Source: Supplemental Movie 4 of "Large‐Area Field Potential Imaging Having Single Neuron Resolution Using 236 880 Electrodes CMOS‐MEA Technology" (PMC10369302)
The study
The authors use a very dense CMOS microelectrode array to record extracellular electrical activity from brain slices, cultured neurons and human brain organoids, and test what compounds do to it.

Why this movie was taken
It shows spontaneous activity of a human cerebral organoid, grown for about 4 months from iPS cells of a Rett syndrome patient and resting on the array. Left panel: vehicle (before drug); right panel: 4-AP 100 µM (a potassium channel blocker). These are electrode maps, not light microscopy, and there is no fluorescent marker. Axes appear to be electrode positions; the outlined shape appears to be the area where the organoid touches the electrodes, with dark blue outside. No colour bar is shown; warmer colours probably mean larger signals, but the exact quantity is not stated. Organoid recordings were sampled at 5 kHz. The printed clock runs from 0.1 to 15.0 s, about 0.1 s per frame. No scale bar.

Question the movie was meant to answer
Where and when is the organoid spontaneously active, and does activity differ between vehicle and 4-AP?

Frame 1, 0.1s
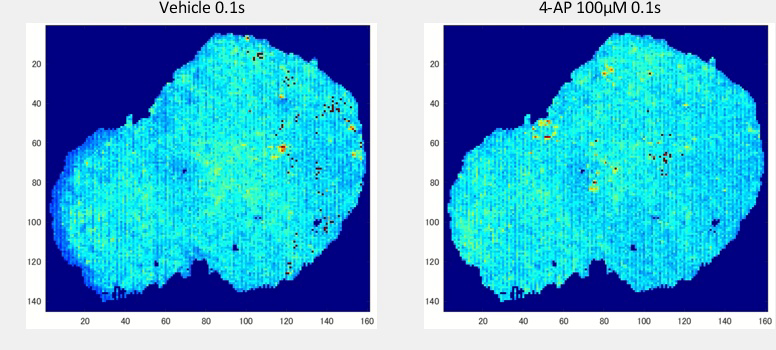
The organoid is a two-lobed piece of developing human neural tissue resting on the electrodes. At about four months, such organoids usually contain progenitors, young, mostly excitatory neurons and early glia. Firing neurons drive currents across their membranes, and nearby electrodes sense the resulting extracellular voltage; synapses can recruit neighbours into network bursts. Rett syndrome usually reflects loss of MECP2 function, which in other models disturbs synapses and network function (PMC7799367). 4-AP blocks voltage-gated potassium channels, notably Kv1 and Kv3 types, so spikes should repolarise more slowly and terminals release more transmitter. The test is whether this network then becomes more active or synchronous.

At 0.1 s neither condition shows an organoid-wide burst: most of the tissue sits at a low, grainy baseline with sparse local foci. In vehicle, one spot inside the larger lobe and a weaker site on its far outer margin stand out. In 4-AP, small groups occupy the middle of that lobe, its upper part and the notch between lobes. These are probably small groups of neurons or their axons. The scattered dark points on isolated electrodes, along vehicle's outer larger lobe and in one cluster under 4-AP, are more likely faulty electrodes than spikes. The vehicle panel's weaker rim on the smaller lobe could reflect poorer contact. One frame cannot establish a drug effect.

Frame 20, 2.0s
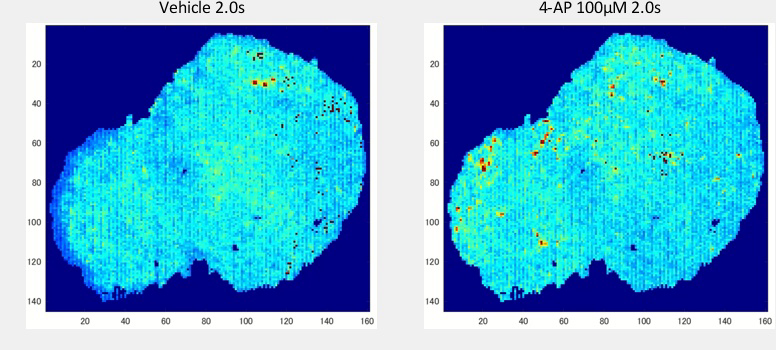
With 4-AP, neurons in both lobes are already being recruited together, whereas in vehicle the tissue is mostly quiet with a few local events. In 4-AP, firing spans the smaller lobe, the notch, the tissue just above it and the upper pole by 0.3 s. The widest events, at 0.9–1.0 and 1.6 s, join all these regions at about twice the interval's average extent; between them firing thins and shifts but never stops, while the lower larger lobe stays quiet. In vehicle, a group at the smaller lobe's rim fires briefly at 0.2, 1.0 and 1.5 s. A short row in the upper larger lobe switches on at 1.5 s and then fires in most frames, as a repetitively firing group would, though electrode noise is possible.

Blocking Kv1-type channels probably lets neurons fire more readily and release more transmitter, so excitation spreads between groups more easily. The elongated patches may be axons or axon bundles, but spikes travel too fast for these 0.1 s steps to show direction. Active sites never swing below baseline as raw spike voltages would, so each frame probably shows the largest signal within its 0.1 s.

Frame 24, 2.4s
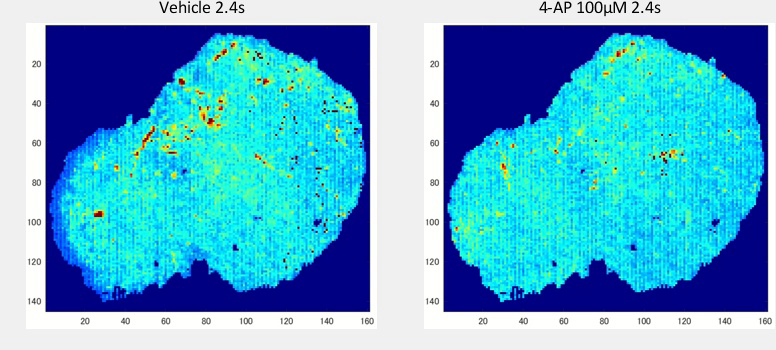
The untreated organoid can also recruit many neurons together. In vehicle, the tissue is nearly quiet through 2.3 s apart from the short row, which keeps firing, and single foci at the smaller lobe's outer edge (2.2 s) and inside the larger lobe (2.3 s). By 2.4 s, groups fire from the notch through the upper larger lobe to its pole, with a separate spot in the smaller lobe. So many sites joining within one 0.1 s step suggests a synaptically driven network burst, though no initiating site is resolved. The thin line at the notch probably marks an axon or bundle.

With 4-AP, firing keeps shifting among local groups, denser at 2.1 and 2.3 s and sparser at 2.2 and 2.4 s. Some sites, including the upper pole and a smaller-lobe spot, are active in both conditions, so the drug probably engages existing circuits more often.

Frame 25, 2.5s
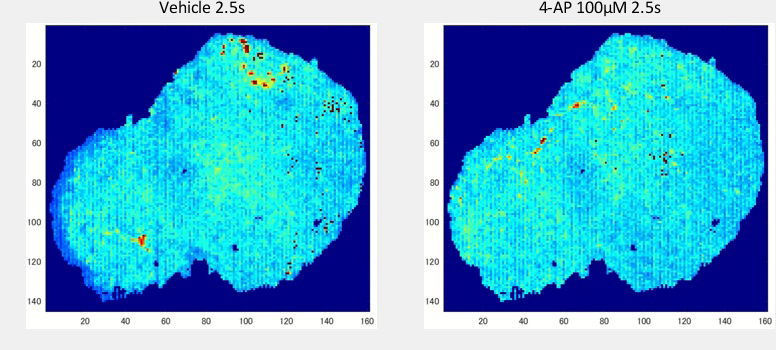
In vehicle, the widespread firing breaks up within 0.1 s. The neurons or axons at the notch and in the middle of the larger lobe fall silent, while a tighter group near the upper pole fires, with an arc of sites just inside it. In the smaller lobe, the earlier spot goes quiet and another group fires deeper in the lobe. Activity may be passing through synapses from the notch toward the pole, but the pole was already active at 2.4 s, so separate overlapping local bursts fit as well. In other networks, transmitter depletion, after-hyperpolarisation or inhibition ends such bursts; nothing here tells which.

With 4-AP, the upper-pole and smaller-lobe foci fade as sites at and just above the notch light up. The notch streak resembles vehicle's at 2.4 s, supporting a fixed pathway, probably an axon bundle, used in both conditions. Vehicle's short row lies within the arc and keeps firing before, during and after the burst, so it seems to be driven locally rather than by the network event.

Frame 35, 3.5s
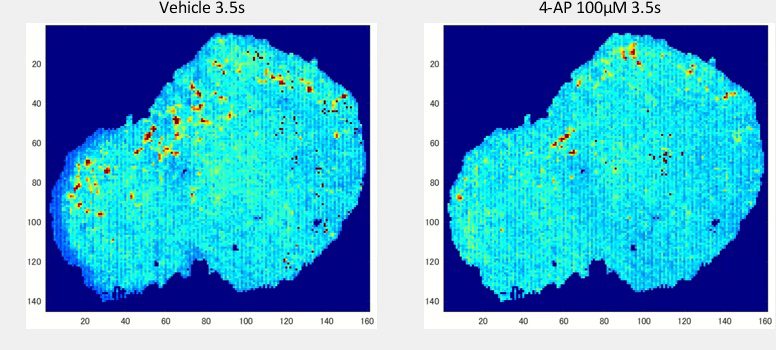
The untreated organoid stays without a network event for about 0.8 s, then recruits a large network. In vehicle, little fires from 2.7 to 3.4 s beyond the short row in the upper larger lobe, active in every frame, and a brief flash of the smaller lobe's rim group at 2.9 s. At 3.5 s, neurons fire together from the outer smaller lobe through the notch and along the upper larger lobe, while the lower parts of both lobes stay quiet. The pause probably lets transmitter stores and excitability recover until recurrent excitation can ignite the circuit again; no starting site is resolved.

With 4-AP, such long silence is absent: firing is almost gone at 2.7 s, moves through the notch and smaller lobe, peaks at 3.1 s around the junction between lobes and just above the notch, spreads over both lobes at 3.2 s and thins again. Two smaller-lobe sites active at 2.8 and 3.2 s closely match vehicle's at 3.5 s, strengthening the case for shared circuits. Here 4-AP raises how often groups fire, not clearly burst size. The row's steadiness leaves electrode noise possible.

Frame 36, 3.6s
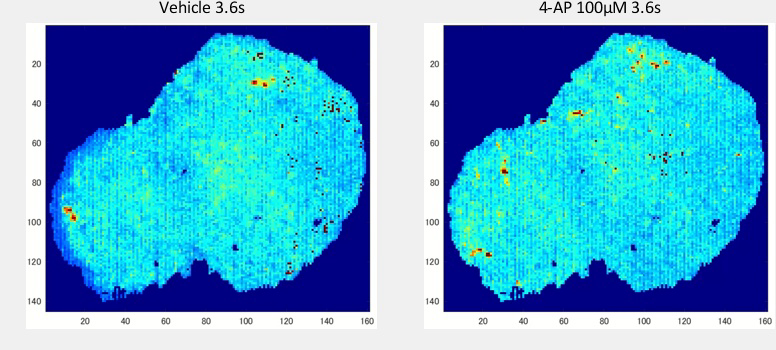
The vehicle network burst ends almost as abruptly as it appeared. Within 0.1 s, neurons from the outer smaller lobe through the notch and across the upper larger lobe fall silent. Such a shared shutdown favours one synaptically coupled event over independent local bursts. Vesicle depletion or spike-triggered potassium currents could be ending it. What still fires are two groups that seem to follow their own timing. The pair of foci at the smaller lobe's rim, silent during the burst, also fired at 1.5, 2.2 and 2.9 s, so it recurs every 0.7 s whether or not the network bursts; this looks like a regularly firing neuron or small group rather than a remnant. The short row in the upper larger lobe is active again too, fitting a locally driven group or electrode noise.

With 4-AP, activity relocates instead of stopping. The notch streak fades while sites just above it, groups beside the upper pole and two places in the smaller lobe fire. One smaller-lobe site closely matches a vehicle focus at 3.5 s, again suggesting shared circuits.

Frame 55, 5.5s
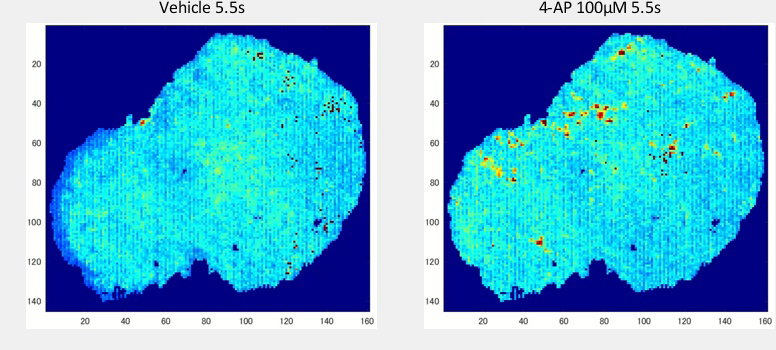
With 4-AP, firing swells and thins about every half second, while the vehicle network stays in small groups. In 4-AP, activity is dense at 3.8, 4.3 and 4.5 s and most widespread at 4.9–5.0 s, when neurons fire from the smaller lobe through the notch to the pole and out to the larger lobe's far margin. It thins at 3.9, 4.6 and 5.2–5.4 s and is wide again at 5.5 s. A streak at the upper pole recurs at 4.1, 4.8 and 5.5 s and the smaller lobe's rim group at 4.1, 4.7 and 5.2 s, so separate groups seem to keep their own rhythms, and some of the wide events may be rhythms falling into step. Recurrent excitation boosted by greater transmitter release could also gather them; nothing shows spread from the notch.

In vehicle, one smaller-lobe group recurs at 3.9, 4.5, 4.9 and 5.2 s, and the rim pair returns at 4.5 s; both match 4-AP foci. At 4.1 s the pole group and its inner arc fire again almost exactly as at 2.5 s, now without a preceding network burst, so this is a unit able to fire alone. Vehicle's short row fires in nearly every frame to 4.5 s, then mostly in alternate frames, and is silent at 5.5 s, as neurons with spike-frequency adaptation would.

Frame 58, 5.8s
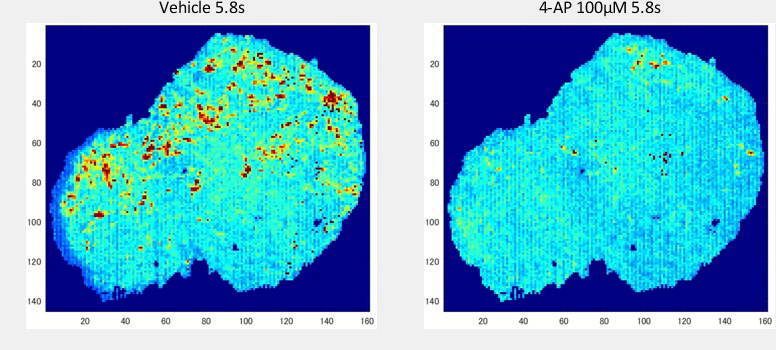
The untreated organoid now fires its most extensive network burst so far, rising from near-silence within one 0.1 s step to about four times the extent of its bursts at 2.4 and 3.5 s. In vehicle, only a notch focus is active at 5.5 s, then a few sites just below it, then a group deeper in the smaller lobe at 5.7 s. By 5.8 s, neurons fire from the outer smaller lobe through the notch to the upper pole and, unlike before, along the larger lobe's outer margin. The lowest parts of both lobes remain mostly quiet. The preceding foci may have triggered the burst, but similar ones have passed without igniting it. The longer quiet spell probably allowed fuller synaptic recovery and wider recruitment, though three bursts cannot establish that.

With 4-AP, the network falls back to changing local groups: inside the upper larger lobe, then the notch streak, then near the pole. Vehicle's 5.7 s group closely matches a 4-AP focus at 5.5 s. The widest 4-AP events, at 0.9–1.6 s, outdid vehicle's first two bursts but reach only about a third of this one. Frequent firing may keep synapses partly depleted under the drug and so prevent such massive recruitment.

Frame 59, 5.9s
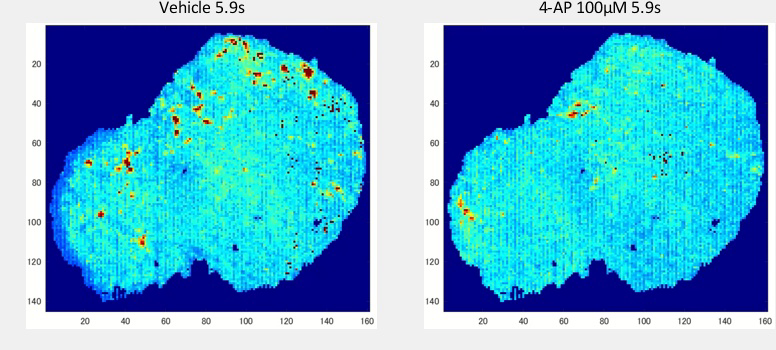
The vehicle burst is winding down, but unlike at 3.6 s it leaves firing spread across both lobes. Within 0.1 s, neurons in the middle of the larger lobe and the dense group on its outer margin fall silent. Smaller groups remain active near the junction in the smaller lobe, above the notch, at the upper pole and along the nearby outer edge. Most are at new positions, although one smaller-lobe focus persists from 5.8 s. The burst therefore seems to pass between subgroups as it fades, rather than every site simply weakening. Slow NMDA-type currents or asynchronous transmitter release could sustain such a tail while depletion and after-hyperpolarisation silence the earliest groups. Neither is measured, and late conduction through polysynaptic paths fits as well.

With 4-AP, the network stays between larger events: the pole group fades while separate groups just above the notch and at the smaller lobe's outer rim fire. Their simultaneous firing could reflect coupling or chance.

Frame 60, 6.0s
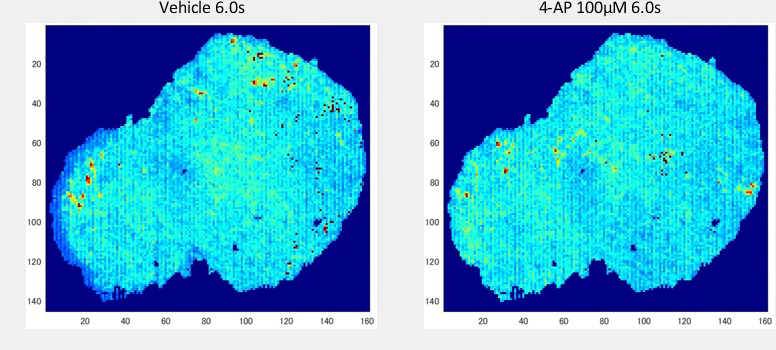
The vehicle burst is now almost over, with the two lobes shutting down differently. In the larger lobe, most groups above the notch, at the pole and along the outer margin fall silent. The survivors, including one pole focus and a short row inside the upper lobe, lie at or beside sites already firing at 5.9 s, so here the tail is simply fading in place. In the smaller lobe, neurons near the junction stop while a chain along the outer rim fires, mostly at new sites. Late synaptic recruitment, away from already exhausted or refractory groups, could explain this. A separate local burst would look the same.

With 4-AP, firing relocates again without gathering into a network event. The group above the notch fades as weaker sites appear just below it, in the upper smaller lobe and at the larger lobe's far outer edge. The rim stays weakly active. Such scattered, low-level firing fits local excitability raised by 4-AP, still short of network ignition.

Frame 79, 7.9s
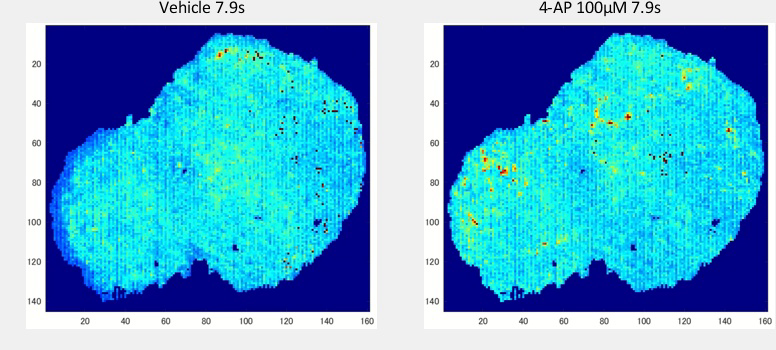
With 4-AP, firing becomes sparser than in any stretch since 0.1 s, exposing single groups that keep their own rhythm, while the vehicle network rests after its large burst. In 4-AP, the streak at the upper pole fires at 6.1, 6.6, 7.1 and 7.7 s, and the smaller lobe's rim group at 6.4, 7.0 and 7.5 s. After near-silence at 6.7–6.8 s, a chain of groups from the smaller lobe through the notch to the pole fires together at 6.9 s; the junction beside the notch is strong at 7.6 s, and by 7.9 s firing has moved to the smaller lobe and an arc above the notch. After-hyperpolarisation or inhibition could hold each group silent for about half a second before it fires again. Groups with similar rhythms will sometimes coincide, so the 6.9 s chain need not be a network ignition. In other brain organoids too, most neurons fired more regularly than at random (PMC9338020).

In vehicle, the burst is over by 6.1–6.2 s, and then only isolated groups fire, with silence at 7.5–7.6 s, fitting slow recovery after wide recruitment. The pole streak appears at 6.3 and 7.2 s; it and a smaller-lobe focus at 6.6 s match 4-AP sites. The same streak thus recurs faster under 4-AP, as raised excitability would predict.

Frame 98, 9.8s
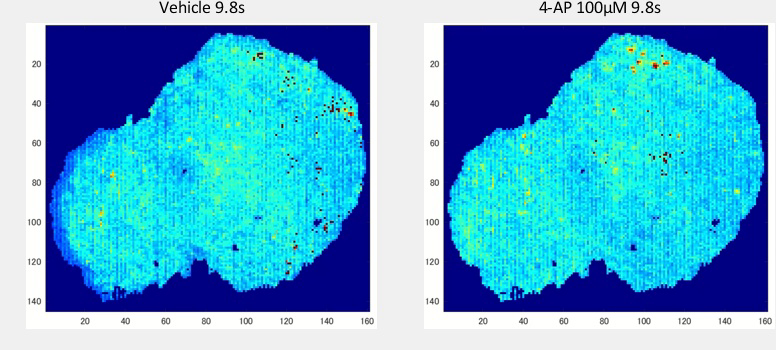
With 4-AP, the network enters another sustained active episode, weaker than the one around 0.9–2.1 s, then quietens. Dense firing along the outer smaller lobe continues through the notch to the arc above it at 8.5 s; wide firing returns at 8.7 and 8.9 s with clear dips at 8.6 and 8.8 s, and at 9.0 s the junction beside the notch fires strongly with groups in both lobes. The group above the notch fires again at 9.2 s, and by 9.8 s only the pole stands out. Boosted transmitter release could let such circuits re-excite one another until depletion or inhibition wins; the rapid dips suggest that many groups pause together after firing.

In vehicle, isolated groups fire first. The pole streak recurs at 8.1, 8.9 and 9.6 s, still about every 0.8 s, and the separate pole group with its arc seen at 2.5 and 4.1 s partly returns at 8.6 s. At 9.5 s a small burst recruits the notch, the hub region above it and the upper-outer larger lobe; by 9.8 s little remains. A smaller-lobe streak and a spot near the lower cleft match 4-AP sites, again suggesting shared circuits. This vehicle burst is far smaller than the one at 5.8 s despite a longer rest, so quiet time alone does not set burst size.

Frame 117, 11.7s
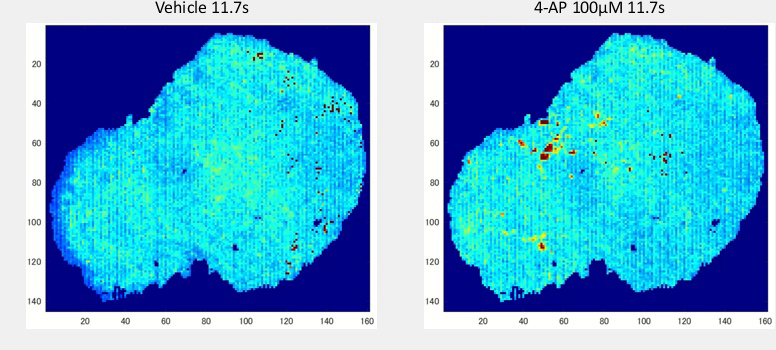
With 4-AP, firing swells and fades in short cycles, while vehicle neurons fire only as local groups. In 4-AP, activity is wide at 10.2 s, mainly around the junction beside the notch. At 10.4 s little remains beyond a lower smaller-lobe group, and at 10.5–10.7 s many sites across both lobes are active again. After a lull, a notch streak fires at 11.4 s, the pole and rim are strong at 11.6 s, and clustered firing fills the junction at 11.7 s, joined by a deep smaller-lobe group also active at 10.7 s. The pole streak fires at 10.0, 10.5, 11.0 and 11.6 s and the rim group at 9.9, 10.3, 10.8, 11.2 and 11.6 s. Two distant groups with similar half-second rhythms thus move in and out of step, which argues against one circuit driving both at every cycle, although weak coupling across the lobes remains possible. After each discharge, recovery from after-hyperpolarisation, inhibition or depletion probably sets the pause.

One upper smaller-lobe site fires at 10.1, 11.1 and 11.4 s, again as repetitively firing neurons would.

In vehicle, a smaller-lobe rim group fires at 10.1 and 10.4 s, then near-silence follows. An arc above the notch appears at 11.4 s and is gone at 11.5 s without igniting a wider burst. It partly overlaps 4-AP's group at 10.7 s, again suggesting shared circuits.

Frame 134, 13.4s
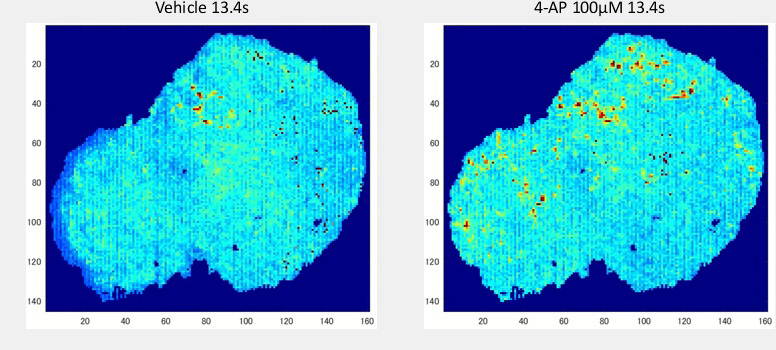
With 4-AP, activity builds toward wide events in both lobes, and different combinations of groups take part each time. A group just above the notch, the hub, fires at 11.9–12.1, 12.5, 12.8–12.9 and 13.1 s. It joins the rim, junction and pole in a wide event at 12.9 s, but it is nearly quiet in another at 12.6 s, when the pole, rim and upper-outer larger lobe fire. It is silent again at 13.2–13.3 s, when neurons across the smaller lobe become strongly active with the pole and then the upper-outer larger lobe. By 13.4 s the hub fires with the pole and outer larger lobe. The hub is therefore one frequent participant rather than the evident trigger. Prolonged terminal depolarisation under 4-AP probably strengthens output between many groups, though common input or coinciding rhythms could also bring them together.

In vehicle, a smaller-lobe group fires at 12.2, 12.3 and 12.5 s, and the short row is active in most frames from 12.1 to 13.1 s, again like bouts of repetitive firing. The pole group with its arc recurs at 12.9 s, closely resembling 2.5 s. At 13.4 s a vehicle arc overlaps the 4-AP hub yet fires almost alone. That circuit therefore exists without drug and does not by itself ignite the network.

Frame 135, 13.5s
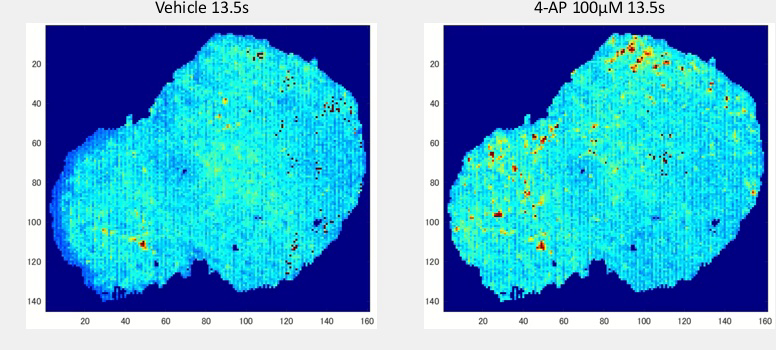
With 4-AP, the wide event continues while its membership changes. Within 0.1 s, neurons in the hub above the notch fall almost silent, and so does the group in the upper-outer larger lobe. Firing meanwhile becomes denser at the pole, at sites nearer its tip, and continues across the smaller lobe, from the junction beside the notch to a group deep inside. The smaller lobe was already strongly active at 13.3 s, before the hub fired, so the hub neither clearly started this event nor is needed to keep it going. More probably several groups with prolonged transmitter release and local recurrent excitation sustain it in turn, each pausing after its own discharge; separate local bursts or shared input also fit.

In vehicle, the matching arc shrinks to a few foci without recruiting the pole, while one smaller-lobe group fires. That group closely matches the deep 4-AP focus, another sign of shared circuits; since the recordings are separate, their coincidence in time means nothing.

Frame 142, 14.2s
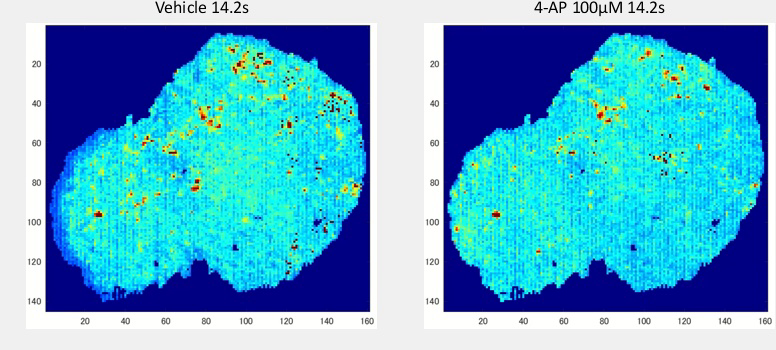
The untreated organoid ignites another organoid-wide burst from near-silence, while under 4-AP firing stays dense and keeps relocating. In vehicle, only the short row and a smaller-lobe group at 13.6 s recur, and little fires at 14.1 s. By 14.2 s, neurons fire from the smaller lobe through the notch and hub region to the pole and outer larger lobe. The hub fired almost alone at 13.4 s, so whether it and its partners fire together probably depends on how excitable they are at that moment.

With 4-AP, the chain from the junction through the hub to the pole is strong at 13.7 and 14.0 s, the latter among the widest 4-AP events. At 13.6 and 13.9 s the chain is mostly quiet while groups at the smaller lobe's outer rim fire, but the network as a whole never falls silent. The rim fires every 0.3 s here, faster than before, and may simply be keeping its own cycle; two repeats cannot show that it re-ignites the chain. By 14.2 s, fewer groups remain.

At 14.2 s, vehicle's hub and a compact smaller-lobe focus closely match 4-AP's, and its spot between the hub and the lower cleft matches 4-AP's at 13.7 and 14.0 s. 4-AP thus appears mainly to make existing groups fire more often.

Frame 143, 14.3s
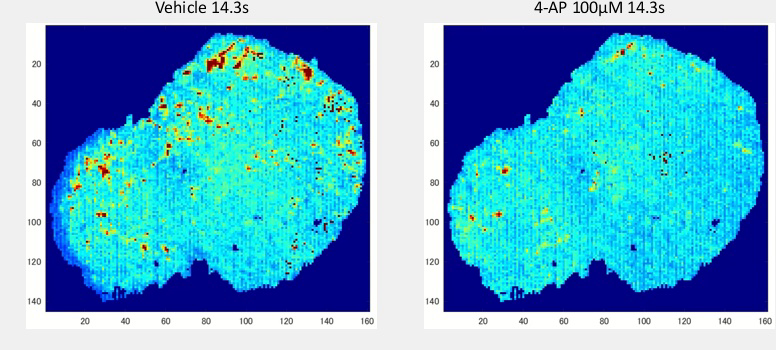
The untreated network burst is still gaining strength in its second 0.1 s step, more than doubling in extent, whereas vehicle's earlier bursts were already shrinking by then. In vehicle, neurons at the upper pole now fire densely, with a streak toward its tip. A strong group ignites in the upper-outer larger lobe, and new groups fire in the upper smaller lobe and deep inside it. The hub above the notch keeps firing at about the same strength, while a spot between it and the lower cleft goes quiet.

The upper smaller lobe, deep smaller lobe and upper-outer margin are therefore recruited after the hub and the first pole sites. A lag of up to 0.1 s is long for conduction along one axon, so relay through several synapses, or slow build-up of recurrent excitation, is plausible. Because the pole was already active at 14.2 s, shared input also fits.

With 4-AP, the network thins sharply: the hub falls almost silent, leaving a pole streak and smaller-lobe foci. The streak and two of those foci lie at or near vehicle's, again suggesting shared circuits. Vehicle's burst is clearly wider than any 4-AP event, so 4-AP is not simply enlarging recruitment.

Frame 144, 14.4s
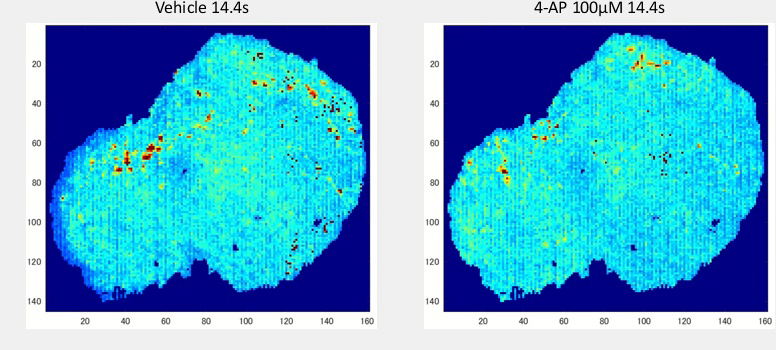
The vehicle burst is now contracting, but as it does so it reaches a group that had not yet taken part. Within 0.1 s the pole, the deep smaller lobe and most of the hub fall silent, and firing in the upper-outer larger lobe shrinks and shifts to nearby sites. At the same time neurons at the junction beside the notch, almost silent through the burst's first two steps, fire strongly together. These neurons are therefore recruited 0.1–0.2 s after the hub and pole, perhaps through several synapses or on release from inhibition; a separate local burst would look similar. The burst thus moves through the circuit as it fades, rather than every site weakening together. The junction group overlaps the one 4-AP engaged at 13.7 and 14.0 s, again pointing to shared circuits.

With 4-AP, small groups return while the hub stays quiet. The pole's streak gives way to sites nearer the interior, neurons fire at the notch edge, and one smaller-lobe focus persists and strengthens as a deeper one stops. Boosted release could be restarting the circuit from several places, though it is still short of a network event.

